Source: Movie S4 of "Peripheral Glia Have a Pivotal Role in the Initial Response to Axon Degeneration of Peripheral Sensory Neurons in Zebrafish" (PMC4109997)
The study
The authors express a bacterial nitroreductase fused to mCherry (Ntr) in some of the peripheral sensory neurons of cranial nerves V, VII, IX and X. Nitroreductase converts the prodrug metronidazole (Met), added to the water, into toxic products inside the expressing cells. They study how these neurons and the surrounding cells respond in live larvae.

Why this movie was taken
The larva is a panther mutant (loss of the MCSF receptor), in which macrophages and microglia are known to be scarce in the head until about 7 days. It was 4 days post fertilization, anaesthetised in agarose and kept in 10 mM Met. Single-panel epifluorescence; red is Ntr-mCherry, expressed in sensory cell bodies in ganglia and in their axons; expression is variegated, and ectopic expression varies between larvae. Anterior left, dorsal top. Stated: 18 h of treatment, one image every 5 min. The file has more distinct frames than this implies, so exact timing is uncertain; no clock or scale bar.

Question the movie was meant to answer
How does the mCherry signal change in form, brightness and location during Met treatment in this mutant?

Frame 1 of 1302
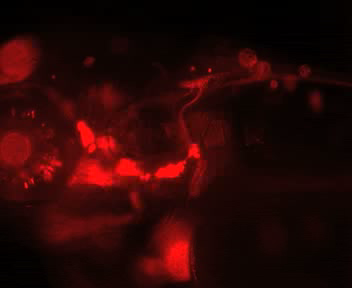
The cranial sensory system is being filmed as it starts to face a toxin made inside its own neurons. Ganglia of nerves V, VII, IX and X hold sensory cell bodies whose peripheral axons reach skin, pharynx and viscera, while central axons carry touch, taste and visceral signals into the hindbrain. Neurons expressing Ntr-mCherry should convert Met into DNA-damaging products; their neighbours should be spared unless toxic products or debris affect them. In related work on such larvae, debris uptake depended on the glia that ensheath these neurons as well as involving recruited macrophages, and macrophages were not recruited to the damage in panther mutants (PMC4749159). This larva therefore shows what dying neurons and their glia do when macrophages are scarce.

For now the neurons look structurally intact. Ntr-mCherry fills compact, solid ganglia behind the eye and in a chain below the probable ear region, and the hindmost cluster sends a smooth, unbroken axon bundle dorsally to a brighter patch, probably a central terminal field in the hindbrain. A fibre continues toward the trunk. Saturated signal hides individual cell bodies, so early damage could be missed. The rounded cells along the back, the broad patch below the eye ganglion and the bright ventral tissue are probably ectopic expression, and the few small dorsal specks cannot be assigned to dying neurons. The lens glow may be autofluorescence.

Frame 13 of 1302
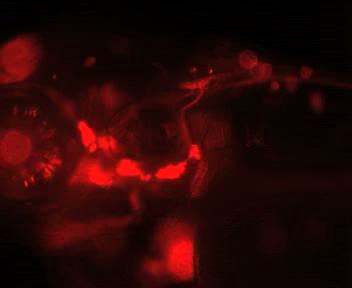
The sensory neurons show no visible damage yet. The ganglia behind the eye and along the chain below the ear keep their outlines, the small cells bridging neighbouring ganglia are still in place, and the hindmost cluster's axon bundle runs unbroken to its probable hindbrain terminal field. All of these move together by a slight amount, as expected if the whole larva shifts rather than cells migrating. The ectopic cells along the back also keep their rounded form, and the dorsal specks have not multiplied.

This early stability fits a delayed mode of killing. Met must enter the tissue and be reduced by Ntr, and DNA damage must build up before a neuron commits to death. In related work on Met-treated larvae of this kind, the first neurons were dying, and the most distal axons changing, by 2 hours (PMC4749159); each image is held for six frames, so at the stated interval only about 10 minutes of recording have passed here. Damage may already be starting, because mCherry reports cell shape and membrane integrity, not DNA lesions, and saturated ganglia would hide small losses.

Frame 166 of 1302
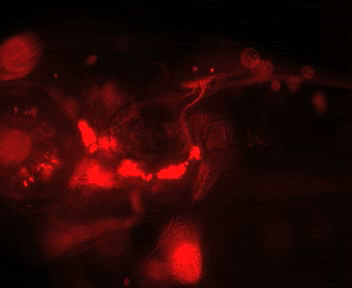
The sensory neurons are still alive in outline, but the ganglia may be showing the first loosening of their packing. Along the chain below the ear, ganglion edges have gradually become more scalloped, and small cells between the two hindmost clusters, and those bridging the middle ones, now stand out as separate beads. Early shrinkage of dying neurons, which pull away from neighbours as they lose volume, could do this. However, the terminal branches in the hindbrain and the folds near the ventral tissue have also sharpened, so a small change in focus could explain much of it.

The axon bundle remains continuous and has not beaded, so axons are not visibly degenerating ahead of their cell bodies. No spray of mCherry debris surrounds the ganglia, and the two dorsal specks persist in place. The ventral ectopic tissue has become rounder and shifted slightly toward the tail, probably because the body settled or swelled there; this need not reflect cell death.

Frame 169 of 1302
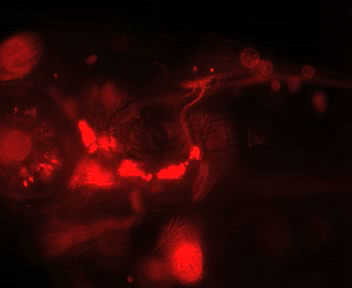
The sensory neurons did not visibly change over this short interval. Each ganglion behind the eye and below the ear keeps its place and extent, the small bridging cells are all still there, and the hindmost cluster's axon bundle still runs unbroken to its probable hindbrain terminal field. No neuron has rounded up, burst or shed mCherry fragments, so any Met-induced damage is still hidden inside cells that hold their membranes and protein.

The ganglion edges and terminal branches look softer again, but this comes with coarser video compression and is not axon loss. It also weakens my earlier suggestion that ganglia were loosening, since part of that scalloping probably reflected image sharpness. The ventral ectopic tissue and a small round body beneath it moved slightly while the ganglia stayed still, probably through local movement of the soft ventral body, not a response to the toxin.

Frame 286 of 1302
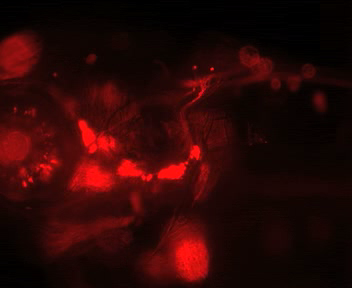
The sensory neurons are still holding together, with no clear cell death yet. Each ganglion behind the eye and below the ear keeps its mCherry and its place, and no shower of fragments surrounds them. The small cells at the ends of the hindmost clusters again look beaded, but nearby folds have sharpened too, so shrinkage remains unproven.

The axon bundle deserves more attention. Its stretch just above the hindmost ganglion has become slightly fainter and more diffuse, having lost roughly 15% of its starting contrast, while its branches at the hindbrain look crisper and the ganglion itself is unchanged. Early axon damage would fit in time, about 3.9 hours into the recording, because axons of these neurons begin to change within hours of Met (PMC4749159). A small tilt or rise of the head through the focal plane remains possible, because the bundle can still be traced and has not fragmented.

The ventral ectopic tissue keeps creeping tailward, and the small round body below it wandered irregularly before disappearing from that spot; it is probably a loose cell or debris, with no visible link to the neurons.

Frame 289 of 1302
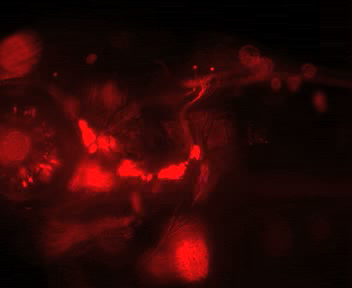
The sensory neurons did not visibly change over these few frames. Every ganglion behind the eye and below the ear keeps its mCherry and outline, and no neuron has swollen, burst or shed fragments, so the expressing cells still hold their membranes closed whatever DNA damage Met is causing inside.

The small cells bridging the middle ganglia, and those leading up to the hindmost cluster, remain distinct beads although coarser compression has blurred the finer folds and terminal branches. Their separation is therefore not just a product of image sharpness, but they may simply be loosely packed neurons that were always separate, and they have not shrunk further.

The axon bundle stays dim just above the hindmost ganglion but can still be followed to the probable hindbrain terminal field. The lack of any further fading or breakage here gives no support to axon degeneration, though so short an interval could not exclude a slow loss.

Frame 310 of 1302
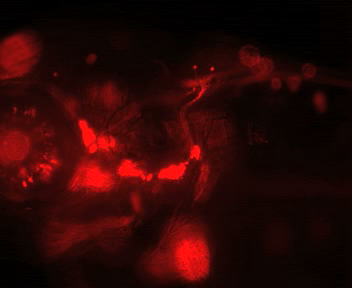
The sensory neurons still show no visible death. Every ganglion behind the eye and below the ear keeps its outline and mCherry, and the small bridging cells hold their size and spacing. None has rounded up, burst or shed fragments. The expressing cells are therefore keeping their membranes closed and retaining the fusion protein, although Met is probably already being reduced inside them. This does not show that their DNA is undamaged.

The axon bundle above the hindmost ganglion can be followed a little more clearly, as a smooth, unbeaded tract reaching its probable hindbrain terminal field. Nearby tissue folds have sharpened too, so this is better image definition, not axon recovery. The bundle has not regained its starting brightness, so slow axon damage is still possible, but it has not yet broken anywhere. The two dorsal specks persist in place and have not multiplied. With no obvious neuronal debris yet, the scarcity of macrophages in this mutant has not been put to a visible test.

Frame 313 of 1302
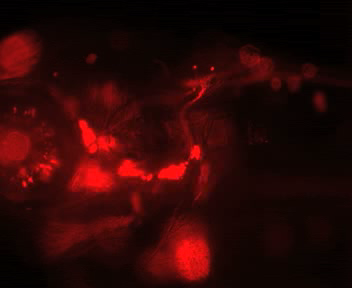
The sensory neurons did not visibly change over these few frames. Every ganglion behind the eye and below the ear keeps its place, extent and mCherry, and no neuron has burst or scattered fragments, so the expressing cells still hold their membranes closed. The axon bundle still runs from the hindmost ganglion to its probable hindbrain terminal field, and the two dorsal specks stay put, with no new debris around them.

The small cells bridging the middle ganglia look less separate, but coarser compression has blurred the fine branches and folds at the same time, so the cells have probably not moved together or swollen. This tempers my earlier note that their beading was independent of image sharpness: their spacing is a poor measure of shrinkage. Any DNA damage from reduced Met remains hidden, and a clear loss of mCherry or release of fragments would be better evidence of death.

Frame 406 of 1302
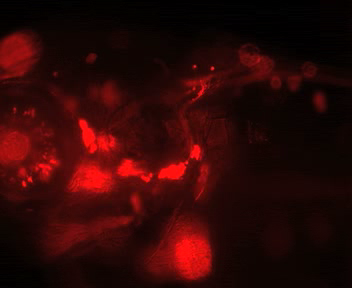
The hindmost cluster's axons are now losing signal ahead of their cell bodies. The bundle above this ganglion has dimmed steadily, by about a quarter over this interval and by more than a third since the start, while the ganglion keeps its saturated extent. The terminal branches in the hindbrain look more granular. Early axon degeneration would explain both, and it fits the axon changes known within hours of Met in this kind of larva (PMC4749159). Defocus of the bundle could add to the fading, nearby folds are also sharper, and the bundle is not yet broken.

The first large ganglion in the chain below the ear has gradually lost part of its upper, tailward shoulder, leaving a thinner neck to the small bridging cells. At the lower end of the ganglion behind the eye, a rounded cell that stood apart has become narrower and less distinct. Neurons losing volume or mCherry as toxic Met products accumulate could explain these changes, but a small tilt shrinking the saturated area could too. No neuron has visibly burst or scattered fragments, and the two dorsal specks are unchanged, so debris clearance still cannot be judged.

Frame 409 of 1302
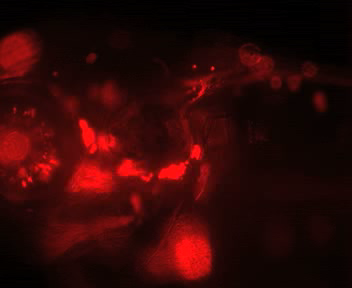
The sensory neurons did not visibly change over these few frames, so any shrinkage is slow, with no sudden collapse. The first large ganglion below the ear keeps its reduced upper, tailward shoulder and thin neck to the bridging cells even though compression is now coarser. That makes the loss more than a one-frame artefact, but does not separate neuronal shrinkage from bleaching or tilt.

The rounded cell at the lower end of the ganglion behind the eye stands apart again, with a dim line between it and its neighbour. My earlier reading that it had become less distinct was therefore probably image definition, and it is weak evidence of damage.

The axon bundle still reaches its probable hindbrain terminal field, and the granular branches there have not broken up further. No neuron has burst or shed fragments, so the dying cells, if any, still hold their mCherry and leave no visible debris for phagocytes to clear.

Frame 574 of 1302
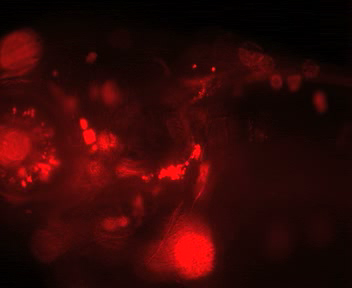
The Met-treated cells are now visibly dying, and not in step. The hindmost cluster's axon bundle keeps fading, to about a third of its starting contrast, and its hindbrain terminals break into dots, while the ganglion it leaves keeps its extent until late in the interval. Axons therefore probably degenerate before these cell bodies visibly shrink, although saturation could hide early loss in the ganglion and defocus could add to the fading.

In the chain below the ear, the second ganglion stays solid for about half the interval, then breaks into bright beads that remain in place, as expected if neurons shrink and fragment. The first fades much earlier, in step with the broad patch below the eye ganglion. Both show fine parallel striping as they dim, so ectopic muscle may contribute to that ganglion's signal and its early loss may not be purely neuronal. Behind the eye, tightly packed neurons round up and separate. Different Ntr levels could explain the staggering. Since the lens and eye signals hold and the ventral tissue does not dim, general bleaching is unlikely.

A long ventral strand retracts into two lumps, probably ectopic muscle. Two rounded cells on the back dim but keep a textured rim. Fragments linger in place, but it is too early to judge clearance.

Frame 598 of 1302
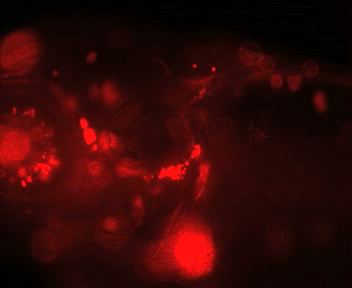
An ectopic cell, or a piece of one, abruptly loses its mCherry in the ventral head, while the dying neurons change only slowly. Of the two lumps left by the retracted strand, the tailward one keeps its place and brightness for about half the interval, then vanishes between one image and the next, within about 5 minutes; its partner persists. Such a sudden loss fits membrane rupture, with soluble Ntr-mCherry diffusing away, though detachment out of focus is possible. No engulfing cell is visible, since only mCherry is imaged.

The small beads ahead of the fragmented ganglion fade gradually, the hindmost ganglion shrinks further and the hindbrain axon remnants look slightly sparser, but the main neuronal clumps stay in place. Neuronal debris is therefore being removed slowly, if at all. This does not point to macrophage scarcity, because bright ganglion remains also persist in the Met-treated larva not described as a mutant (Movie S1).

The two rounded cells on the back have dimmed but keep the textured rims they had near the start, so nothing shows that they have emptied.

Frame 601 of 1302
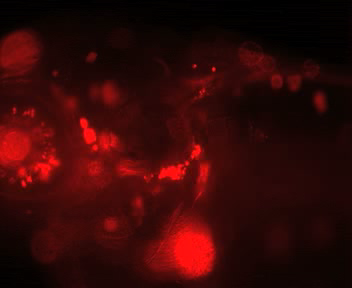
The dying neurons and their remains did not visibly change over these few frames. The beaded clumps of the fragmented ganglion below the ear, the small cell leading up to the hindmost cluster and the axon remnants in the hindbrain all keep their places. The finer dots look softer only because compression is coarser. Behind the eye, the few rounded, separated cells stay compact and bright, so they have probably kept their membranes closed enough to hold soluble Ntr-mCherry, whether or not they are already committed to death.

The surviving ventral lump also persists beside the place where its partner vanished, so that sudden loss did not spread to its neighbour here. No neuronal fragment is carried off or disappears, but a 5-minute step is too short to test clearance by either glia or macrophages. On the back, the rimmed cells, including a third one farther tailward, keep the textured form they had early in the recording.

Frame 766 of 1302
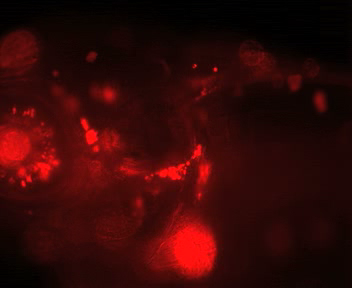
Ectopic cells go on dying abruptly, while the neuronal remains change shape but are hardly removed. The last ventral lump vanishes early, in a short step like its partner's, so that partner's loss spared it only for a while. Later, one of the rounded cells on the back, already paler in the middle, dims within about half an hour to a faint ring and is almost gone, while the two cells tailward of it on the dorsal trunk stay filled. Membrane rupture with escape of soluble Ntr-mCherry explains both best.

The neurons break down more slowly. The fragmented ganglion below the ear thins at its headward end into smaller clumps, the hindmost ganglion goes on shrinking, and the fibre below the strand beside it shortens to a bead. Behind the eye, the upper rounded cell narrows, probably by shrinking, and the granular remnant below fades.

Most bright clumps and the two dorsal specks nevertheless remain near their original places through these 2 to 3 hours. Slow clearance is clear, but its cause is not: bright ganglion remains also persist in Met-treated Movie S1, whose larva is not described as a mutant, and unlabelled glia could still be engulfing small fragments here.

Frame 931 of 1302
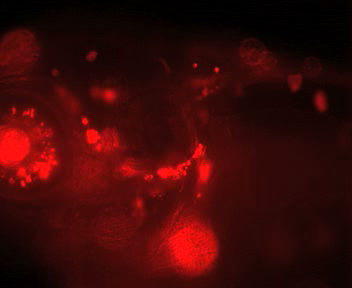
The dying sensory neurons are now mainly condensing and breaking into smaller pieces rather than disappearing. Behind the eye, the upper elongated cell pinches into two beads by the middle of the interval; about two-thirds of the way through, the lower bead joins the large clump beneath it within roughly 15 minutes, leaving the upper one alone as a small round remnant. Fragmentation of a dying neuron explains the pinching, and the join could be true fusion, overlap or uptake by one neighbour. In the fragmented ganglion below the ear, the headward clumps draw early into a smoother, compact mass, while the loose pieces ahead of it resolve into a few discrete beads that stay put. In the hindbrain, the axon remnants go from a short streak to separate dots, as expected when degenerating axons fragment.

The bead below the hindmost strand shrinks slowly, but most neuronal debris and both dorsal specks persist, so clearance remains slow. The textured and filled cells on the back change little.

The ventral tissue, which I used earlier as evidence against bleaching, is less saturated and shows more fibrous texture. Ectopic Ntr-mCherry loss or a focus change could explain this; general bleaching is unlikely because the lens brightens.

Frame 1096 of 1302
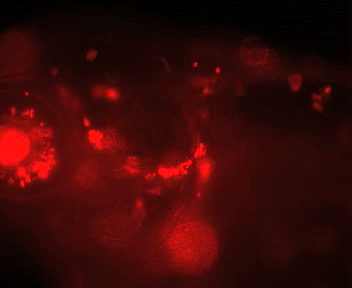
An ectopic cell on the back now dies by shrinkage and fragmentation, unlike its neighbours that emptied. The tailmost cell stays elongated for about half the interval, rapidly contracts into a bright bead, then breaks into a loose cluster of pieces that keep their Ntr-mCherry. This looks apoptotic, with membrane-bound fragments holding the protein in, so membrane rupture is not the only way ectopic cells die here. The adjacent filled cell remains intact.

The neurons change late and less: behind the eye, the largest compact clump becomes lumpy and splits at its edge, while the granular patch beside it fades. The hindbrain axon dots dwindle to one main patch, through clearance or a focus shift. Most debris below the ear and both dorsal specks still persist, fitting slow clearance.

The ventral tissue dims steadily while its fibres stay visible, making Ntr-mCherry loss likelier than defocus. The saturated lens was a poor bleaching control, but unsaturated cells on the back hold their brightness, so uniform bleaching remains unlikely.

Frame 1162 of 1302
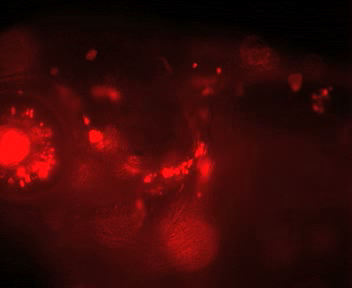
A piece of the dying ganglion below the ear breaks away and travels, the first clear relocation of neuronal debris here. The ganglion's headward end first stretches toward the small beads ahead of it. A bright, compact piece then separates within one or two images, about 5 to 10 minutes, and over the next 45 minutes moves slowly headward and ventrally, changing shape as it reaches the beads' position, while the main mass it left is shorter. Neighbouring clumps hold their places, so whole-body drift cannot explain this. An unlabelled cell is probably dragging or engulfing debris. In related work on this kind of larva, uptake of debris depended on ensheathing peripheral glia, and macrophages were not recruited to the damage in panther mutants (PMC4749159), so a glial cell is a better candidate than a macrophage; loss of adhesion with passive drift is also possible. Clearance is therefore slow rather than absent, and my picture of debris simply staying in place needs qualifying.

Behind the eye, the largest clump becomes rounder as its lower fragments dim, and the bright cell dorsal to it fades. On the back, the fragmented ectopic cell's pieces rearrange and some dim but stay clustered, while its filled neighbour remains intact. Both dorsal specks persist.

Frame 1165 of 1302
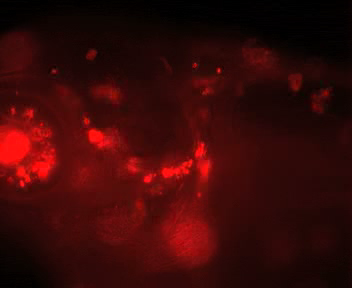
The dying neurons and their debris did not visibly change over these few frames, but the depth of the head in focus begins to shift. The piece that broke from the ganglion below the ear stays beside the small beads, still separated from the main mass by a gap, and keeps its Ntr-mCherry. It has therefore not sprung back or been quickly broken down. A slow or paused phagocyte, glial or macrophage, could be holding it, but so could simple lodging in the tissue, and a 5-minute step is too short to tell these apart.

Behind the eye, the largest clump seems to merge with its lower fragments, and the pieces of the broken ectopic cell on the back look less distinct. The intact cells on the back blur at the same moment while a small speck near the eye sharpens, as expected if the head tilts or moves in depth, so neither change is good evidence of fusion or digestion. The filled neighbour on the back, the bead below the hindmost strand and both dorsal specks persist, with no new rupture or removal.

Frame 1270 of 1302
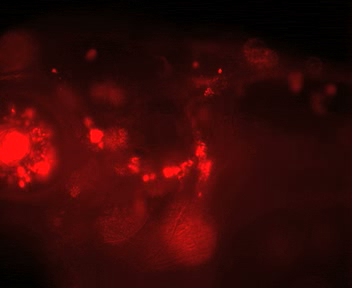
Fragments are now being redistributed as well as broken down, although the shift in focal depth continues at the start of the interval. Below the eye ganglion, a faint, cell-sized patch travels ventrally and somewhat headward, then slows and sharpens into a cluster of fine grains, while nearby clumps stay put. An unlabelled phagocyte carrying Ntr-mCherry debris would explain both movement and grain, but the movie does not show whether it is a glial cell, another engulfing cell or a macrophage, and loose debris could also drift.

The piece freed from the ganglion below the ear stays beside its bead except in one image, when it rounds up and dips ventrally by nearly its own width, then is back 5 minutes later. A tether or a holding cell could pull it back.

The striped patch tailward of the large clump behind the eye, present beside it for a long time, alternates between streaks and grains; focus could do this, so it is not good evidence of disintegration. On the back, the broken ectopic cell's pieces dim early to one round body and a faint crescent, together with softening of their neighbours, so defocus explains much of it. The hindbrain remnants sharpen and a faint, dotted line from the hindmost ganglion becomes traceable again, so some axon material had only left focus. Most neuronal debris still remains.

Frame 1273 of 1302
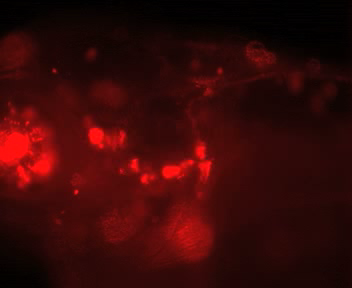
The dying neurons probably did not change much over these few frames; a different depth of the head has come into focus. Some structures sharpen while others blur all at once, in neurons, back cells and ventral tissue alike, which cell death or phagocytes could not do so fast and so widely. The main debris clumps below the ear and behind the eye stay in place, so no new clearance is evident.

The faint line from the hindmost ganglion toward the hindbrain, already traceable before this step, is still there, and the new plane adds a thin fibre running along the back toward the trunk. These are probably residual axons that still hold some Ntr-mCherry, though tissue edges are possible; the back fibre cannot have regrown in 5 minutes. Part of the axon loss I described may therefore have been defocus.

Tailward of the large clump behind the eye, the granular patch appears as streaks again, as expected if focus alone sets its texture. The grains below the eye ganglion now resolve partly into a compact speck, which could still be phagocytosed debris.

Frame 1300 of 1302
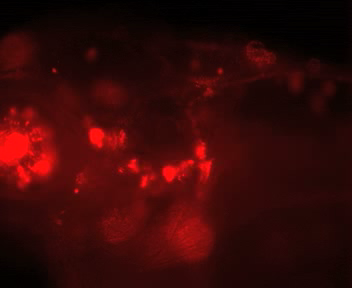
The remains of the dying ganglion below the ear are still condensing and being reshaped late in Met treatment. Its main mass stays elongated at first, then draws in from its tailward side to a rounder body, leaving fine grains along its edge. The ventral piece ahead of it, probably the one that broke free earlier, moves ventrally and headward by roughly its own width over the first 15 minutes or so, then comes about halfway back and ends as an oblique, irregular shape. Neighbouring clumps keep their outlines, so a focus change alone is unlikely. Handling by an unlabelled phagocyte or a tether to the tissue could explain this to-and-fro movement; the frames cannot separate them.

The granular patch below the eye ganglion brightens and shifts slightly tailward, away from its earlier direction of travel, while the speck beneath it stays put. Such a reversal fits a motile cell carrying debris better than steady drift, though the shift is small and the cell type is unknown.

The tailward streaks behind the eye persist, as does the faint probable axon toward the hindbrain. Most debris therefore remains near the end of the recording, supporting slow, incomplete clearance.

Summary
Ntr-expressing sensory neurons convert Met into DNA-damaging products, so killing should begin inside the cell and show up late. Each image is held for six frames, which gives 217 images and matches the stated 18 h at 5 min. The ganglia stayed essentially intact to frame 313 (4.3 h). The hindmost ganglion's axon bundle dimmed first and steadily: it had lost over a third of its contrast by frame 406 (5.6 h) and two-thirds by frame 574 (7.9 h), while its ganglion kept its extent until about 7 h. By frame 574 hindbrain terminals were dotted, the second ganglion below the ear had broken into beads and neurons behind the eye had rounded up; the first ganglion's signal had faded, though ectopic muscle may contribute to it. Ectopic cells also died, some losing signal abruptly and one fragmenting before frame 1096 (15 h). Neuronal remains then condensed and split, but many bright pieces stayed near their ganglia to the end. A few moved between frames 1096 and 1300 (15 to 18 h). Slow clearance cannot be put down to macrophage scarcity, because bright ganglion remains also persist in Met-treated Movie S1, whose larva is not described as a mutant. In related work, debris uptake in this kind of larva depended on ensheathing peripheral glia, and macrophages were not recruited to the damage in panther (PMC4749159), so glia are likely candidates for the reshaping seen here.

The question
The movie answers this partly. Ntr-mCherry changes from solid ganglia and a continuous axon bundle (frames 1 to 313) to beads, rounded cells and dots (frame 574), then to condensed clumps (frames 1096 to 1300). Brightness falls unevenly: the axons, the first ganglion below the ear, the patch below the eye ganglion and, late, the ventral tissue dim, while compact clumps stay bright and diffuse background in the trunk about doubles. Location changes little, apart from a piece leaving the second ganglion (frame 1162) and a granular patch travelling (frame 1270). Breakdown into beads and puncta therefore proceeds in the mutant. Saturation limits brightness readings, as do focus shifts beginning at frames 1165 and 1273. Without labelled phagocytes or a matched sibling and untreated panther larva, an effect of the mutation cannot be measured.

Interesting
First, cells seem to die in two ways. Ventral ectopic cells and one back cell lose mCherry within minutes to half an hour, suggesting membrane rupture, whereas the tailmost back cell shrinks into fragments that retain it, suggesting apoptosis. I am moderately confident of the difference but less of the mechanisms; in retinal neurons Ntr and Met trigger mainly PARP-dependent death with variable apoptosis (PMC13474575). Unsaturated imaging with annexin V and a membrane-impermeant DNA dye, with caspase or PARP inhibition, would test this.

Second, debris travels while neighbouring clumps stay still. The piece freed from the second ganglion twice dips ventrally and comes back, fully or part way, and the granular patch later reverses slightly. Glia or another engulfing cell could carry it, and a tether could pull the piece back. I am fairly sure of the movement, unsure of the carrier; glial and macrophage reporters in panther larvae would identify it.

Third, the axon bundle fades and its terminals turn granular before the hindmost and second ganglia visibly break down. Axons might degenerate on their own programme, but confidence is only moderate, because the ganglia are saturated and a faint line reappears after the late focus shifts. Single-neuron labelling, z-stacks and axon-protective WldS expression would test this.

